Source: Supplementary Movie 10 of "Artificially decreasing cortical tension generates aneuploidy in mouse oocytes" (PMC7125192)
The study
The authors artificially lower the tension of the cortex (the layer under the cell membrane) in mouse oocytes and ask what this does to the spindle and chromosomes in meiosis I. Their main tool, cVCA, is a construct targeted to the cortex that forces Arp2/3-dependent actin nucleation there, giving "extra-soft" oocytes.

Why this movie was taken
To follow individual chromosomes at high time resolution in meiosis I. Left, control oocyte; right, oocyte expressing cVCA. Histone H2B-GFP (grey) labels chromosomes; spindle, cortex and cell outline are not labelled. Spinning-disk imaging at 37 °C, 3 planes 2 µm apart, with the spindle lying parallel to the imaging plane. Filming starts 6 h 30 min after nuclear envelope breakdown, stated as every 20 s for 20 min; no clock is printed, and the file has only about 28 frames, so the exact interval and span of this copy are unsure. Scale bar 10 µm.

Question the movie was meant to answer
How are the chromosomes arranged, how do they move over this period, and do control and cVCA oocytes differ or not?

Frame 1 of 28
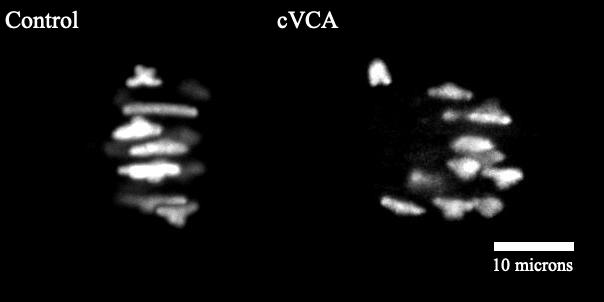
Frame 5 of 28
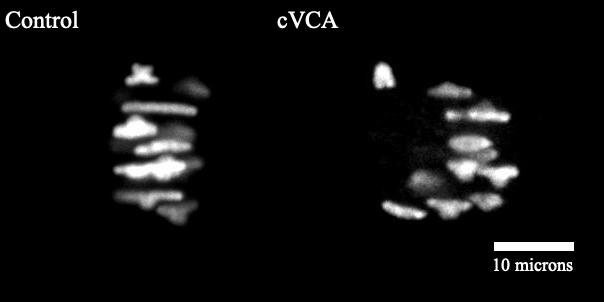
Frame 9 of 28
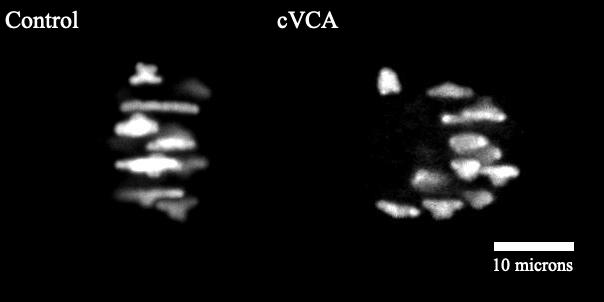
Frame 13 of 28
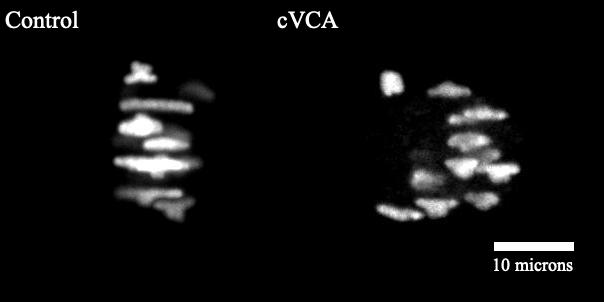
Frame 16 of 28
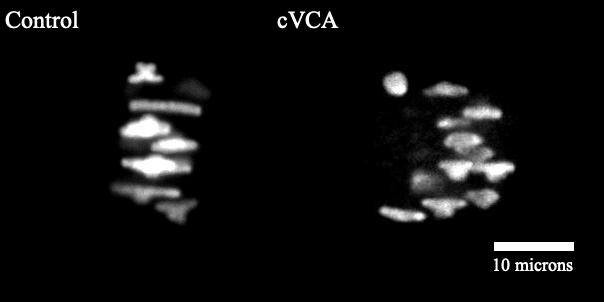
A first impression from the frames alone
The cVCA bivalents turn together: their long axes tilt and sideways shifts grade along the spindle axis, but the plate does not turn with them. Seen in frames: from frame 1 to 28, chromosomes nearest the pole on the outlier's side shift sideways by about 1-1.7 µm in one direction (outlier, outermost opposite-edge bivalent). Those nearest the other pole shift about 1.2-1.75 µm the opposite way (outer core bivalent, inner bivalent of the opposite edge). Bivalents in between hardly shift. The long axes of the top rod, the outlier's neighbour and the core pair swing in the same sense, by roughly 10-20°. The gradient fits about 11° of turning. Rigid rotation would also carry the two spindle edges in opposite axial directions, yet the opposite-edge bivalents move poleward instead. Inference: the spindle axis may be turning or shearing while the bivalents fail to keep a perpendicular plate. This revises the earlier notes, which dismissed rotation from short intervals, called the tilt static and read the outlier's sideways movement as its own. Some of the 'congression' and 'slipping' may come from a turning spindle seen against a fixed frame. Excess or uneven actin-myosin force could turn a spindle, but the movie does not show this.

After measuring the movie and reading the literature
Soft-egg chromosomes tilt, but their plate doesn't turn
In one abnormally soft mouse egg, four of the five clearly elongated chromosome pairs tilted 8 to 13 degrees in the same direction, as if the spindle were turning, yet the plate of chromosomes did not turn with them; in the one control egg the plate did turn.

First, what cannot be shown. No pole or cell outline is labelled in this movie, there is one oocyte per condition, and no other movie opened has the time resolution to repeat the chromosome pattern. Spindle turning is an inference, and myosin or cortical softness as its cause is untested.

What is seen is solid. In metaphase I, bivalents lie along the spindle, so their long axes mark its direction, and in a solid-body turn axes and plate turn equally. I tracked twelve objects in the cVCA oocyte over 28 frames. Sideways shift falls smoothly along the spindle, with a slope of 14° (95% 12-17°), and survives dropping any bivalent or both outliers. Of five bivalents elongated enough for a reliable angle, four tilted 8-13° in the matching sense and one 2°. Across all eleven with an angle, seven tilted more than 5° and three went the other way, mostly round or blurred ones. A measure without segmentation gives about 11°. "Turn together" therefore means most, not all. The plate slope is near zero or slightly opposite. Synthetic sequences show that the tracker separates rigid turning (9.3/9.3) from shear (11.2/0.0), and random axial movement on a rigid turn rarely hides the plate turn (P 0.0003-0.033).

In the control the plate turned about 9° and six of seven axes 2-8°, the other way. Turning itself is thus not special to cVCA; the plate failing to follow is the difference, 1 against 1.

The likely reading (about 65%) is a slowly turning spindle or oocyte with poorly aligned bivalents moving along the spindle independently. Real skewing of the spindle (about 23%) fits the numbers almost as well. Movie 8 supports turning: a labelled cVCA spindle turned about 13° in an hour while the outline turned -1°. Its chromosomes turned the same way, so it does not show the lag, and its control spindle turned 8-9° in the following hour, into anaphase.

The source paper plots these chromosomes (Fig. 3a) and shows a changing spindle angle (Fig. 2a) without comment. It states no spindle-frame correction for its MSD. In this pair, removing the gradient takes away three quarters of cVCA lateral MSD, but a fourfold excess over control remains, so the paper's conclusion is not overturned. Nearest in print: PMC8077531 states that the meiosis I spindle does not rotate in metaphase, while PMC11423871 notes MII spindles turning by degrees.

A deciding test is chromosome tracking in the spindle frame with labelled poles, in many control and cVCA oocytes.

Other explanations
1. Real internal shear or skewing of the spindle: about 23%. Core kinematics are close to pure shear (14° against 0-1°). For: random axial movement fits poorly. Against: known labelled spindle turning gives a simpler source. Cannot be separated without poles.
2. Three-dimensional roll or out-of-plane tilt: about 5%. Moves chromosomes by depth, not by axial position; depth is lost in the projection, so not excluded.
3. Drift, focus or segmentation error: about 3%. Null test 0.0, small drift, gradient kept in in-focus rim bivalents. Focus and merging do spoil E/N and F/G.
4. Rigid rotation alone: about 2%. Predicts an equal plate turn, which the tracker recovers in a synthetic case (9.3/9.3).
5. A few bivalents tilting independently: about 2%. Leave-one-out slope 13.8-14.8°.

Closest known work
PMC7125192 (opened): same movie; reports misalignment and wider chromosome exploration in cVCA; does not separate spindle turning from chromosome movement.
PMC8077531 (opened, passages; nearest statement on turning): says the mouse meiosis I spindle does not oscillate or rotate in metaphase and migrates straight along its axis. The turning seen in Movie 8 and inferred here sits badly with that, at least in cVCA.
PMC11423871 (opened, passages): MII mouse spindles often translated or rotated by micrometres or degrees in about 30 min and were registered to the spindle frame. Same kind of motion, other stage, no uncoupled plate.
PMC8448345, PMC6523234 (abstracts only): MII spindle rotation driven by cortical forces; helical twist in mitotic spindles.
Left as new: bivalent axes and lateral gradient turning without the plate, in one extra-soft meiosis I oocyte. Not found in the 7 searches made.

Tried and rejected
Rigid rotation (no plate turn); pure drift (gradient); outlier-driven fit (leave-one-out, both outliers dropped). Angles of outlier, G, N and K judged unreliable; E, F and H are also below aspect 1.9. Movies 2, 4, 7 too short and Movies 8, 11 too coarse for the chromosome pattern. Turning as a cVCA-specific effect: not supported, as the control plate here turned about 9° and the Movie 8 control spindle 8-9° into anaphase. Spindle turning in Movie 8 as an effect of the whole cell turning: rejected, outline -1° (a known 13° turn read 13°). At the highest threshold the last cVCA angle in Movie 8 is unstable (-15.5° against 0.3°), so frame 8 was not used.

